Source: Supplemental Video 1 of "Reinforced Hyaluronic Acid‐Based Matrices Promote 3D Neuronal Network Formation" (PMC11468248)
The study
The authors culture embryonic mouse (CD1) cortical neurons in very soft 3D hydrogels held in frames of melt-electrowritten poly(ɛ-caprolactone) (PCL) microfibers. They compare gels, with and without astrocytes seeded underneath, for neuron survival and network formation.

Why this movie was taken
It is one of two live recordings of neurons in fiber-reinforced HA-SH (thiolated hyaluronic acid crosslinked with PEG diacrylate), seeded on top of a 2D layer of primary astrocytes from newborn mice. Imaging is label-free digital phase contrast in an incubator microscope at 37 °C and 5% CO2, so no colour or marker separates neurons from astrocytes. It is a single panel. The thick crossing bars are the PCL fiber frame, with about 200 µm spacing; the gel fills the boxes. Images were taken every 5 min for 48 h; the printed clock is in hours:minutes and many file frames are repeats. Scale bar 100 µm. White and black arrowheads are marks added by the authors.

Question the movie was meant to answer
How do the cells in and under the gel behave over 48 h, in shape, position, processes and contacts with each other?

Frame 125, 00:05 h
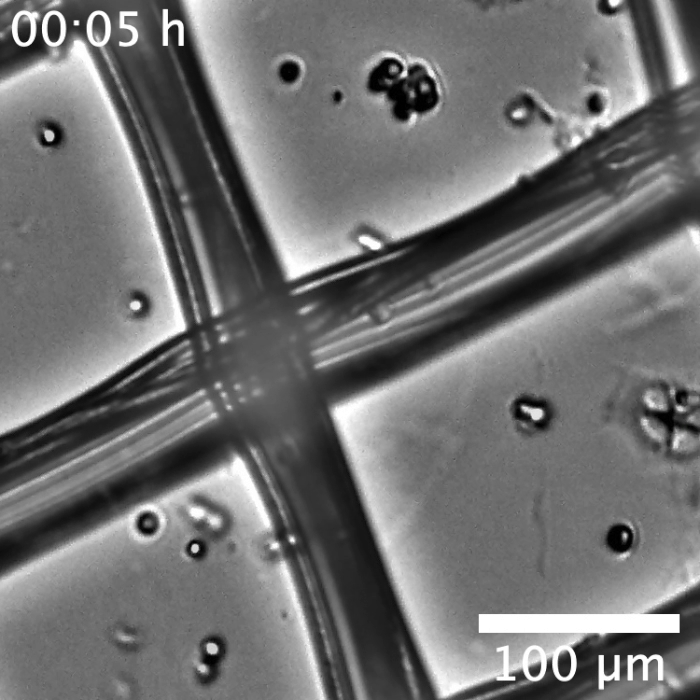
Embryonic cortical neurons sit here in a very soft HA-SH gel above a sheet of newborn-mouse astrocytes, while the PCL fibers carry the mechanical load and leave the gel compliant enough for neurites to push through. Cortical neurons lose their processes when dissociated. In other cultures they rebuild them by extending actin-rich growth cones along microtubule-filled shafts, then specify one axon and several dendrites and form synapses. Astrocytes support this with trophic factors, cholesterol and matrix, and they are themselves motile and able to divide. The recording probes whether cells in this gel survive, extend processes, move and make contact over 48 h.

At the start, most cells are still isolated and round, about 10 µm across, with no clear neurites, as expected of neurons on the day of plating, although roundness alone cannot separate resting cells from dying ones. Some are dark and others bright-centred, probably because they lie at different depths in the gel. One tight clump in the upper box probably reflects incomplete dissociation or early adhesion. A second group, partly cut off by the field edge in the lower right box, is a lobed mass with a faint ragged skirt, so adherent cells, perhaps astrocytes, may already be spreading there. A short process-like extension beside a cell near the fiber, and a faint thin strand in the lower right box, could be an early neurite or part of an underlying astrocyte. The rest of the astrocyte layer is barely resolved, so cell identity remains tentative, and no network is visible yet.

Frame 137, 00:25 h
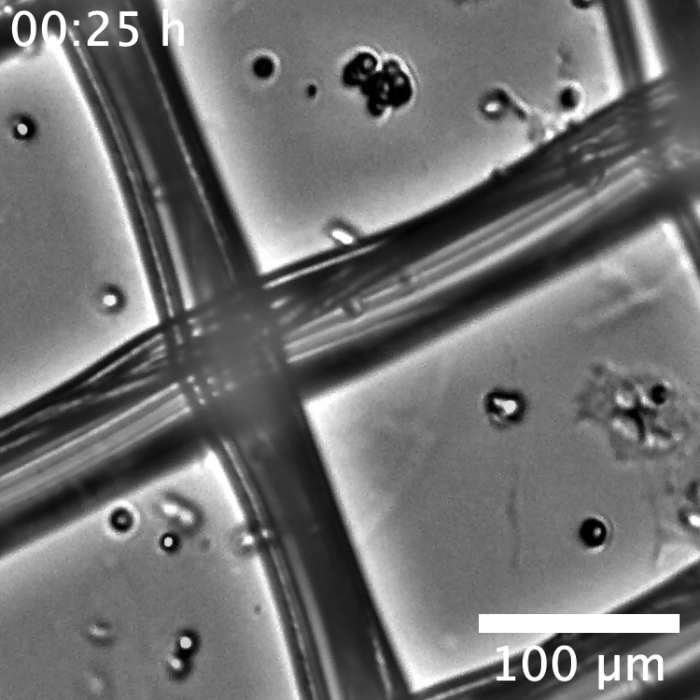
The cells remain at the stage before network formation: over these 20 minutes no new neurite forms and no isolated cell migrates. Cells and fibers are displaced together by about 13 µm, so the shift is a movement of the scaffold or stage, not cell crawling. The clump in the upper box keeps its arrangement, so its cells are neither dispersing nor gathering neighbours. The thin strand and the short process near the fiber also persist, which favours real, stable structures over passing debris but still does not reveal whether they are neuronal.

The exception is the second multicellular group, in the lower right box. Its rounded lobes become smaller and less bright within a granular, ragged skirt that was already partly visible. This could be cells flattening and ruffling through actin-driven spreading, perhaps on or within the astrocyte layer. Blebbing, degenerating cells or a small focus change could look similar, so its fate and identity remain open.

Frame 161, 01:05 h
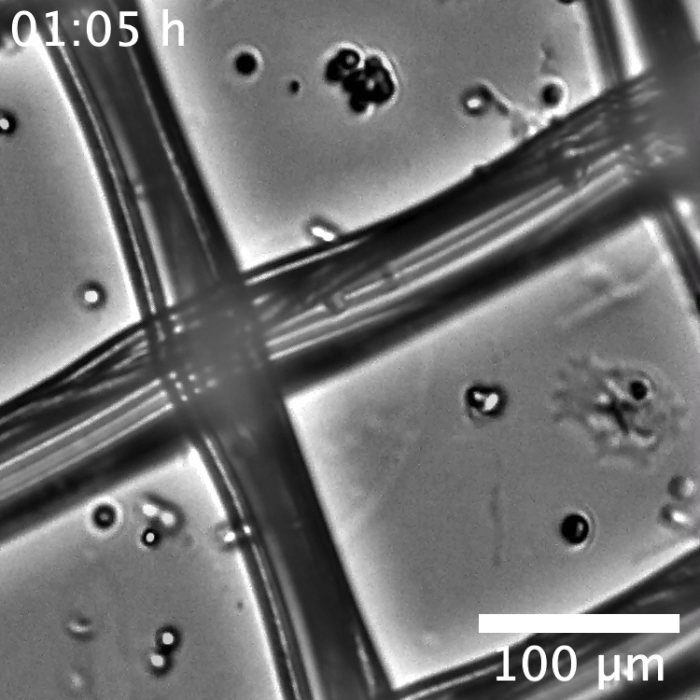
Most cells still show no neurite outgrowth or migration, but the group in the lower right box continues to flatten. Its rounded lobes have almost merged into a low mass with a dark, branched centre, and its skirt widens slightly to about 65–70 µm, with a spikier margin. Progressive expansion around a persistent centre favours spreading, in which actin protrusions form new adhesions as the rounded bodies lower, probably by astrocytes or other adherent cells. It weakens the degeneration reading without excluding it. One small dark round cell stays on the group without flattening.

At the field edge beside this group, faint ragged extensions disappear between 00:45 and 00:50, leaving two smoother, rounded bodies. Process retraction, through loss of adhesion and actomyosin contraction, could explain this, but a focus change is possible, and both bodies were probably already present, so this is not evidence of division.

The upper clump and thin strand persist. Scaffold and cells again shift together.

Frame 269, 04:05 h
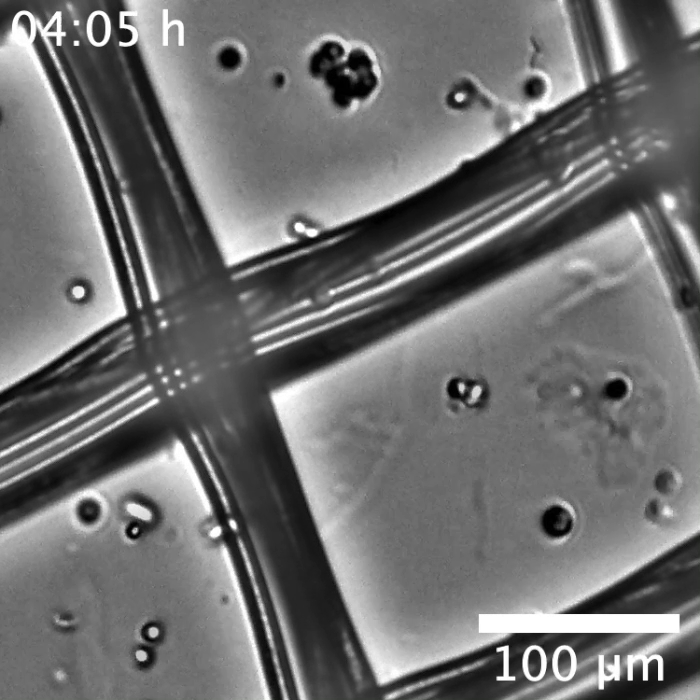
The spreading group in the lower right box becomes thinner and reshapes its margin. Its branched dark centre fades, and by 02:35 a broad lobe reaches toward the lower fiber, lengthening the group in that direction from about 55 to 70 µm while its width barely changes. Local actin-driven protrusion with new adhesions, probably by astrocytes or other adherent cells, would produce such uneven growth. The layer's persistence over three hours further weakens degeneration, though slow loss of contrast could also reflect focus. The dark round cell on it stays unspread, so it has not adopted its neighbours' adhesive state.

In the lower left box, two touching bright cells become one elongated profile between about 01:30 and 02:35. Adhesive compaction or rotation that overlaps them is likelier than fusion.

A wavy strand about 15 µm long beside a round cell near the upper fiber becomes sharper. It could be a young neurite, but it was faintly present before and its link to the soma is unclear. Other single cells remain rounded, and the upper clump holds together.

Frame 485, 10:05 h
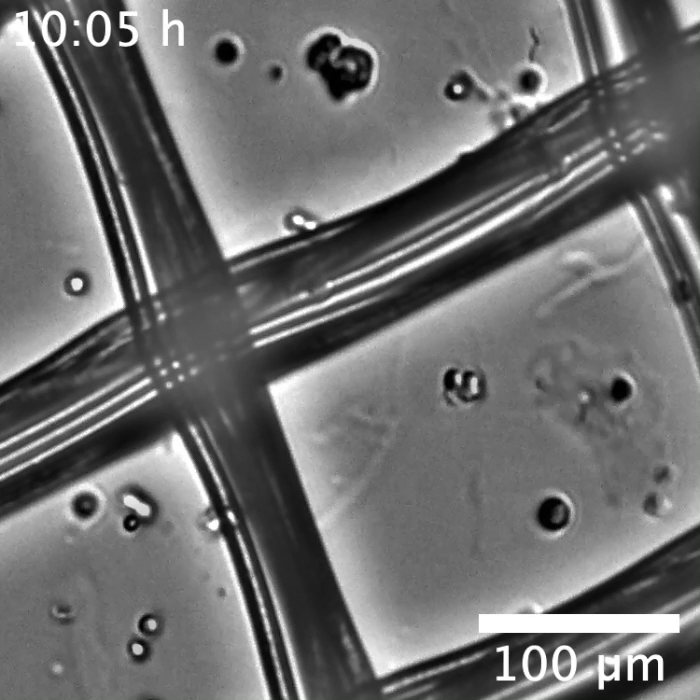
The clump in the upper box stays an intact group whose internal clefts fluctuate: over the last three hours or so they soften and sharpen repeatedly, while the cluster stays in place and its projected area does not shrink, so this is surface rearrangement rather than compaction. Cadherin-based adhesion probably holds the cells together against their own cortical tension, although swelling of dying cells could also blur borders.

The spread group in the lower right box keeps shifting its territory. By about 06:05 its advancing lobe reaches the two rounded bodies near the field edge, and its contrast then fades, consistent with further thinning. The dark round cell on it becomes mobile: between about 07:00 and 08:05 it reverses several times, by roughly 8–12 µm within 10–20 minutes, and over the six hours it ends only about 5 µm from its start. A bright granule in the layer beneath moves much less, so the cell is not simply carried with the sheet; a local pull, a loose tether or its own crawling is likelier.

Beside the upper fiber, the cluster near the process-bearing cell repeatedly changes outline, suggesting protrusion or blebbing without net migration. The wavy strand persists at nearly the same length, so it is not an advancing neurite. Most single cells remain round after ten hours, and no network has formed.

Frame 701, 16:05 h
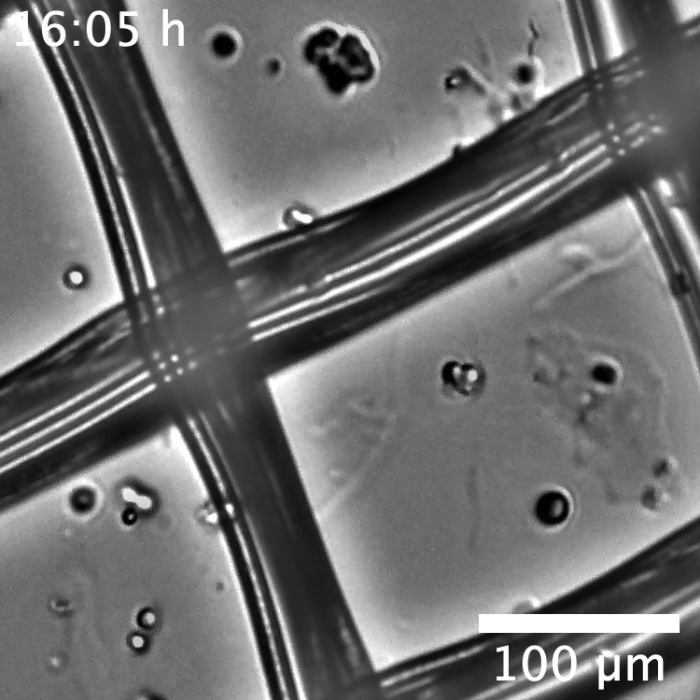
The adherent cells are the active population, while most rounded, putative neurons still sit in place without neurites. In the lower right box, the spread layer remodels its margin into a more distinct thin sheet, consistent with continued actin-driven protrusion. The dark round cell on it travels back and forth: it moves nearly 20 µm between 11:05 and 12:05 and further still by 13:05, about 25 µm in all, then returns, ending about 9 µm from where it began. Fibers, neighbouring cells and even a bright granule in the layer stay within a few micrometres, so the sheet as a whole is not carrying it; a local pull by a protrusion, or crawling of its own, is more likely.

A local distortion of the fiber's outlines also shifts back and forth along its length, suggesting a cell crawling on the PCL, perhaps an astrocyte.

Near the upper fiber, the cluster shows sharper, fine strands about 20 µm long by 16:05. They could be early neurites or glial processes, or may simply have come into focus.

The upper clump's clefts keep softening and sharpening without the group enlarging or dispersing.

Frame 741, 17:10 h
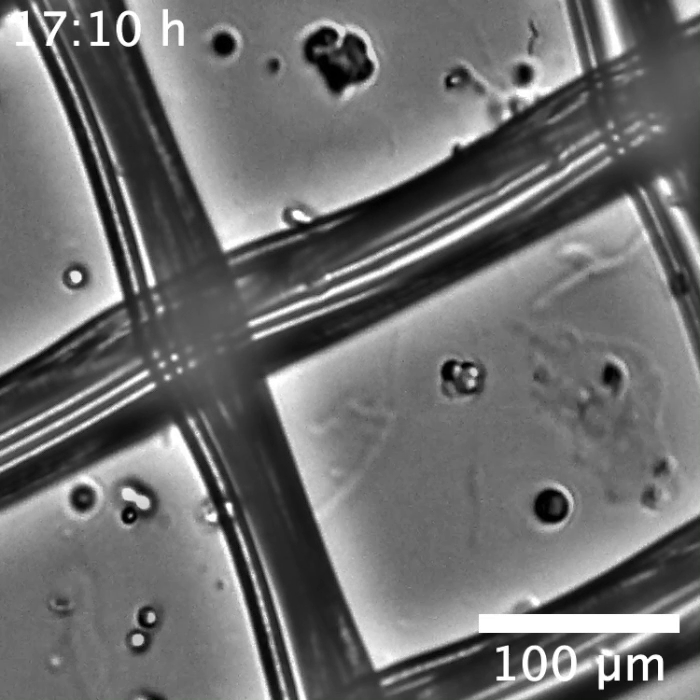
The spread layer in the lower right box remains the most active part of the culture. From about 16:50 its thin edge reaches further toward the strands near the upper fiber, by roughly 10 µm, while its dark interior becomes more granular. This fits a sheet extending by actin polymerization as its contents redistribute, probably in an astrocyte or other adherent cell.

The dark round cell on it hardly moves until 16:35, shifts about 7 µm by 16:50, then partly returns, ending more elongated and tilted. Its jump coincides with the layer's remodelling, so a protrusion may be tugging it, but a bright granule a few micrometres away in the layer stays within about 2 µm. The sheet is therefore not moving as a whole, and the new shape also allows crawling of the cell's own.

Near the upper fiber, the faint fine strands fade while the wavy strand persists at nearly the same length. They were therefore not sustained neurite growth; filopodia-like retraction or a focus change could explain the loss. The upper clump's clefts soften again, so its outline is fluctuating. Most single cells stay round and in place, with no network.

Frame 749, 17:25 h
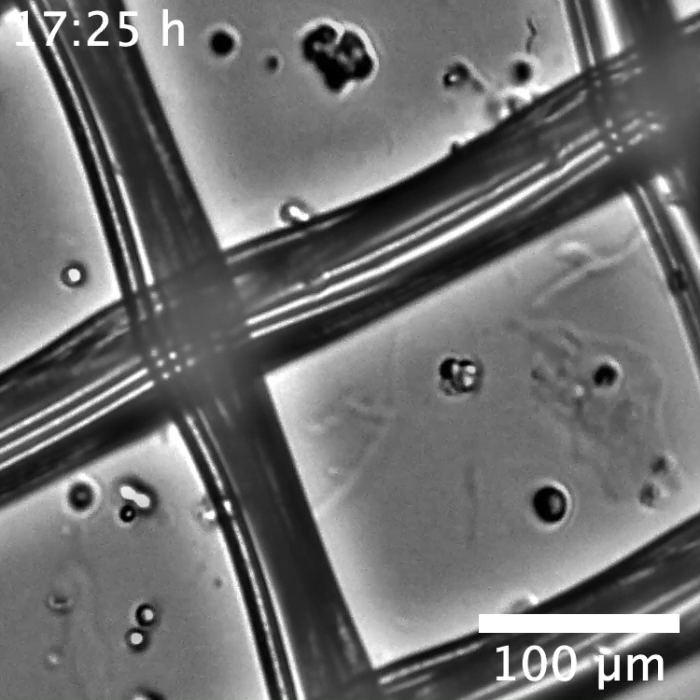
The dark round cell on the spread layer is undoing its recent deformation. By 17:15 it has shifted about 3 µm toward the layer's interior and begun to round up from its tilted, elongated form; it is nearly circular by 17:25. A brief pull that then releases, letting cortical tension restore the sphere, would explain this, but a granule beside it in the layer hardly moves during the shift. The pull would have to be local, and the cell loosening its own adhesions or rotating is equally possible.

The layer beneath, probably astrocytes or other adherent cells, keeps its territory while its interior folds and granules rearrange. A thin ridge near the strands by the fiber becomes clearer, with at most a few micrometres of advance, so this is mainly internal remodelling.

The upper clump's clefts sharpen again, another reversal without cells joining or leaving. The wavy strand does not lengthen, and most single cells remain round and in place.

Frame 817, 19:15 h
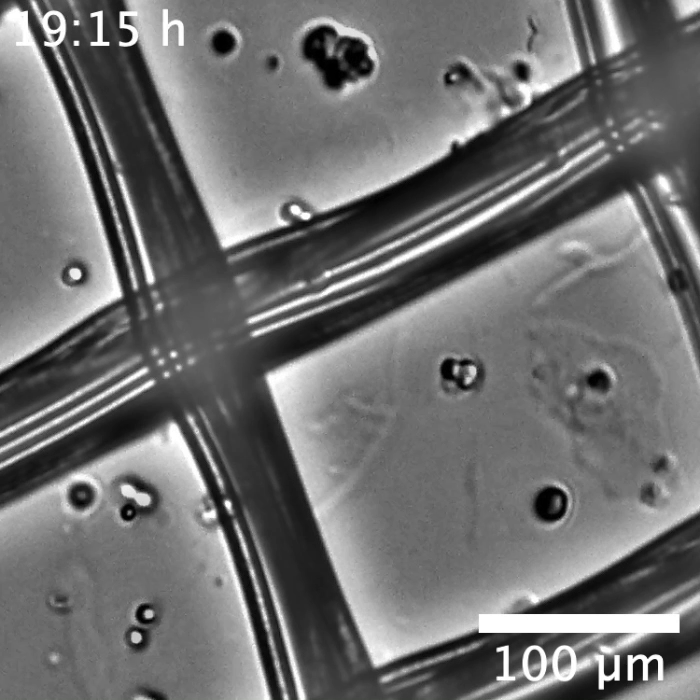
The dark round cell on the spread layer keeps being displaced and returned, so last interval's recoil was one of a series. It moves about 6 µm toward the upper fiber and elongates by 18:05, is back by 18:25, swings about 9 µm the opposite way by 18:55, then returns partway, ending 4–5 µm from its start. Such reversals argue against directed migration. A granule in the layer shifts only about 4 µm over the same time, so a loose tether, local pulls or back-and-forth crawling fit better than movement of the sheet. The layer's ridges and granules fade while a thin outer border remains, so it is probably flattening, although its farthest edge near the strands could also have withdrawn slightly.

Beside the upper fiber, the cluster enlarges from about 18:25. Its folded lobes reach into the gap between the process-bearing cell and its round neighbour, probably by protrusion or blebbing; overlap does not prove contact. The wavy strand does not lengthen. The upper clump rearranges internally without dispersing, and the fiber-associated distortion stays still, so any crawling there has paused. No network appears.

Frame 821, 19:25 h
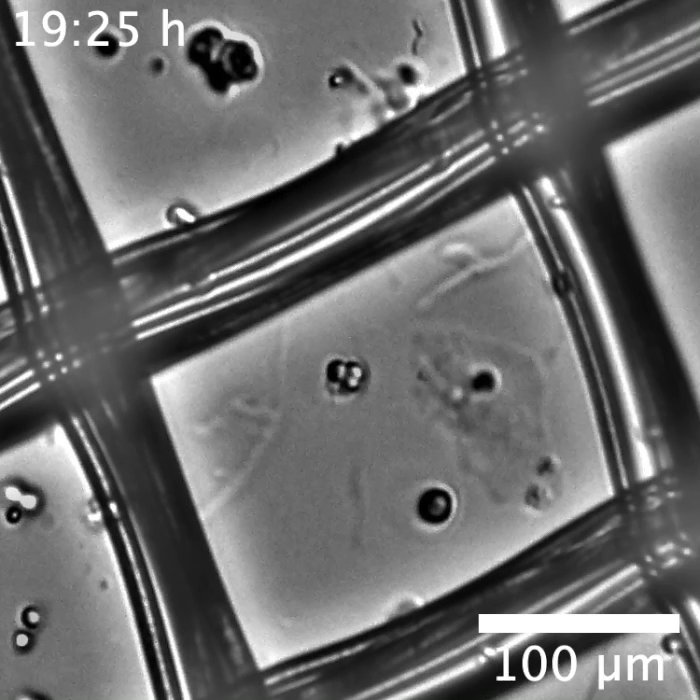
The culture is essentially in place over these ten minutes. Fibers and cells slide together by nearly 60 µm, so this is scaffold or stage movement, not migration. The dark round cell on the spread layer moves no more than about a micrometre relative to its neighbours, so its back-and-forth displacement has paused; its excursions come in bursts rather than continuously.

The layer's interior looks slightly darker and more granular while its thin border keeps its place. This is probably modest redistribution of its contents, or a slight focus change, rather than further spreading. With the whole box now in view, the two rounded bodies beyond its margin sit clear of the fiber.

At the fiber edge of the upper box, a bright doublet becomes one elongated profile. Two touching cells rotating or pressing together could do this, as could focus; fusion or division is not shown.

The folded cluster, wavy strand and upper clump persist without outgrowth, and no network appears.

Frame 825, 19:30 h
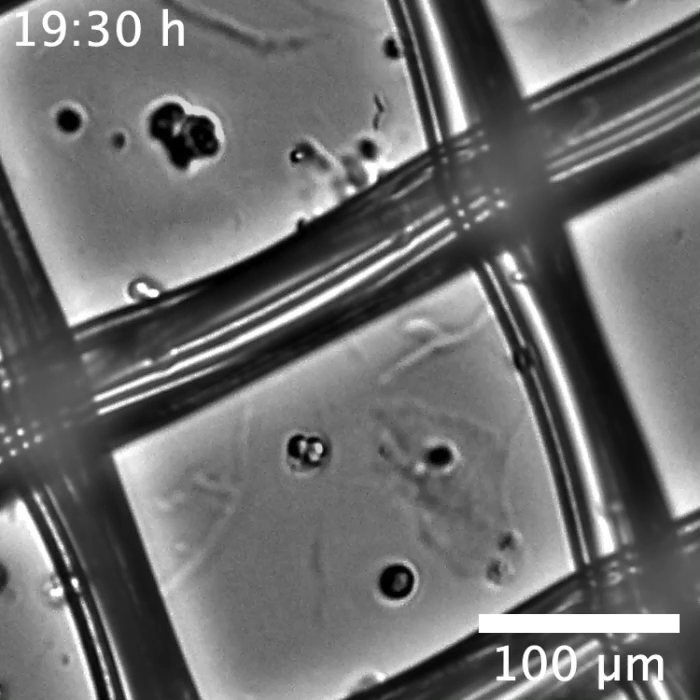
The culture stays largely static over these five minutes. Fibers and cells slide together by about 43 µm, again a scaffold or stage movement. The dark round cell on the spread layer is the exception: it shifts about 2 µm toward the layer's interior relative to its neighbours and becomes slightly oval. This is small, but it resembles the earlier deformations and could be a new weak pull from the layer, or rotation of the cell. The layer's outline otherwise holds.

The bright doublet at the fiber edge of the upper box shows two lobes again, so its single profile at 19:25 was probably brief overlap, rotation or focus; this argues against fusion.

The slide exposes a dark, slender process at least 70 µm long in the upper box. It was outside the view before, so no growth is shown. It could be a neurite or an astrocyte process, and its cell of origin is not visible. The wavy strand and upper clump are unchanged.

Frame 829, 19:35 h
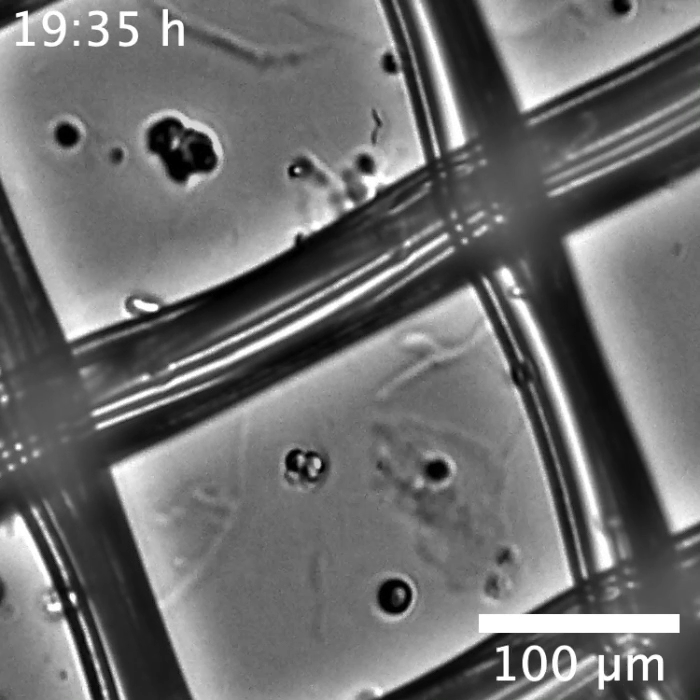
The cells rearrange locally, with no neurite growth or migration over these five minutes; fibers and cells slide together by about 8 µm, once more a scaffold or stage movement.

The bright doublet at the fiber edge of the upper box becomes a single elongated profile again. Because it has now alternated between one and two lobes within minutes, two touching cells rocking or overlapping remains the best reading, though small focus changes could do the same.

The upper clump's internal clefts fill in while its outer contour holds, another brief fluctuation rather than proven compaction. In the small group at the centre of the lower box, the lobes become slightly more distinct, which could be rotation, blebbing or focus.

The dark round cell on the spread layer stays within about a micrometre of its place and looks rounder, so the weak deformation at 19:30 was not the start of a sustained pull. The layer beneath looks more granular without advancing. The long process and wavy strand show no extension.

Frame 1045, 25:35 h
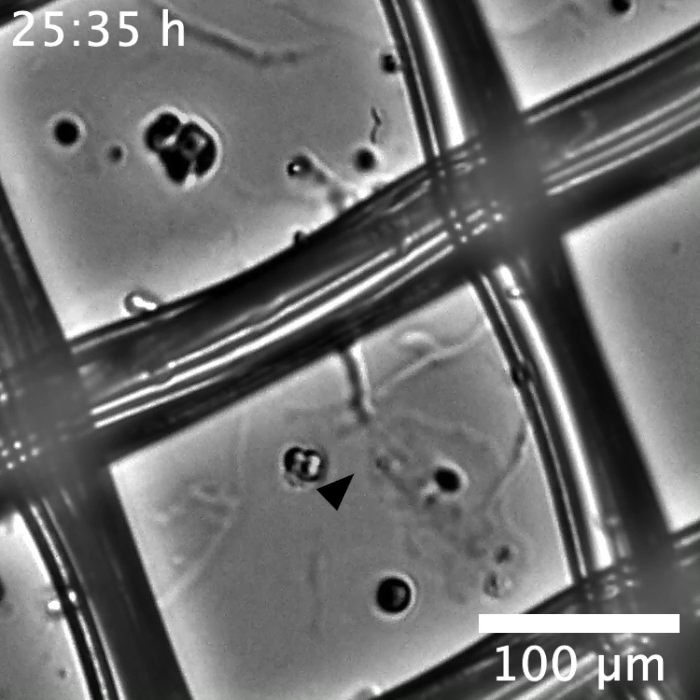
A motile cell, probably an astrocyte or migrating neuron, now extends a process across the lower right box, the first clear outgrowth of the recording. Almost nothing shows at the upper fiber's lower edge at 22:35. By 23:35 a faint process reaches about 20–25 µm into the box, and by 24:35 about 40 µm. It then gains little length but becomes thicker and sharper, with a frayed tip near the spread layer's margin. Actin at the tip and microtubules in the shaft could drive this. The authors' black arrowhead, their sign for neuron–astrocyte interaction, points to the nearby corner of the layer, but contact is not proven.

At 22:35 a rounded body sits at the fiber's opposite edge, and a distortion crosses the fiber in line with where the process emerges. The folded cluster then shrinks and the rounded body is gone by 23:35, so that cell may be crossing the fiber.

Another slender extension, beside the right-hand fiber, becomes distinct by 24:35 and is about 45–50 µm long, with a dark thickening near the fiber, at 25:35. The spread layer's granular interior pales, consistent with thinning, while the dark round cell still ranges over about 20 µm. The upper clump and wavy strand stay put.

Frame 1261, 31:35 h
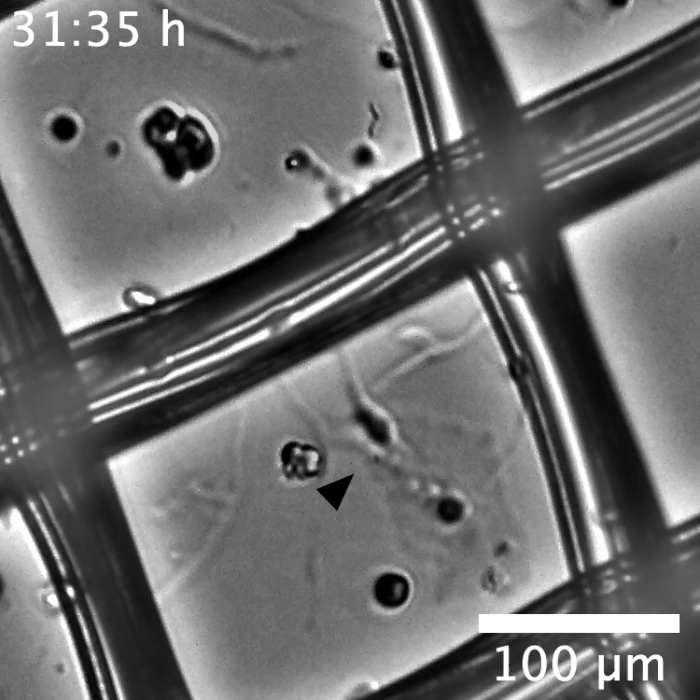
A migrating cell, perhaps a neuron, moves its body into the process it extended earlier, so that outgrowth now looks like a leading process. At 26:35 the process swells near the fiber; by 27:35 a dark cell body sits about 25 µm further in, with a thin process trailing to the fiber. The body then creeps only about 10 µm in four hours. Such leaps are known from neurons, where tension in the leading process and motors on microtubules pull and actomyosin can push from behind (PMC7490296), although astrocytes can also translocate. The cell is triangular at first, and around 28:30 a curved side branch about 20 µm long reaches the edge of the lobed cluster. The branch withdraws by about 30:05, so any contact was brief. The cell then becomes spindle-shaped, pointing into the spread layer.

The dark round cell on that layer travels about 30 µm away between 27:35 and 28:35 and largely stays there. Bright material in the layer that lay against it stays behind, which favours a local pull or crawling over carriage by the whole sheet. The layer fades further, as does the slender extension beside the right-hand fiber.

A new fine strand, aligned with a distortion of the upper fiber, suggests another cell there. The upper clump and wavy strand stay put.

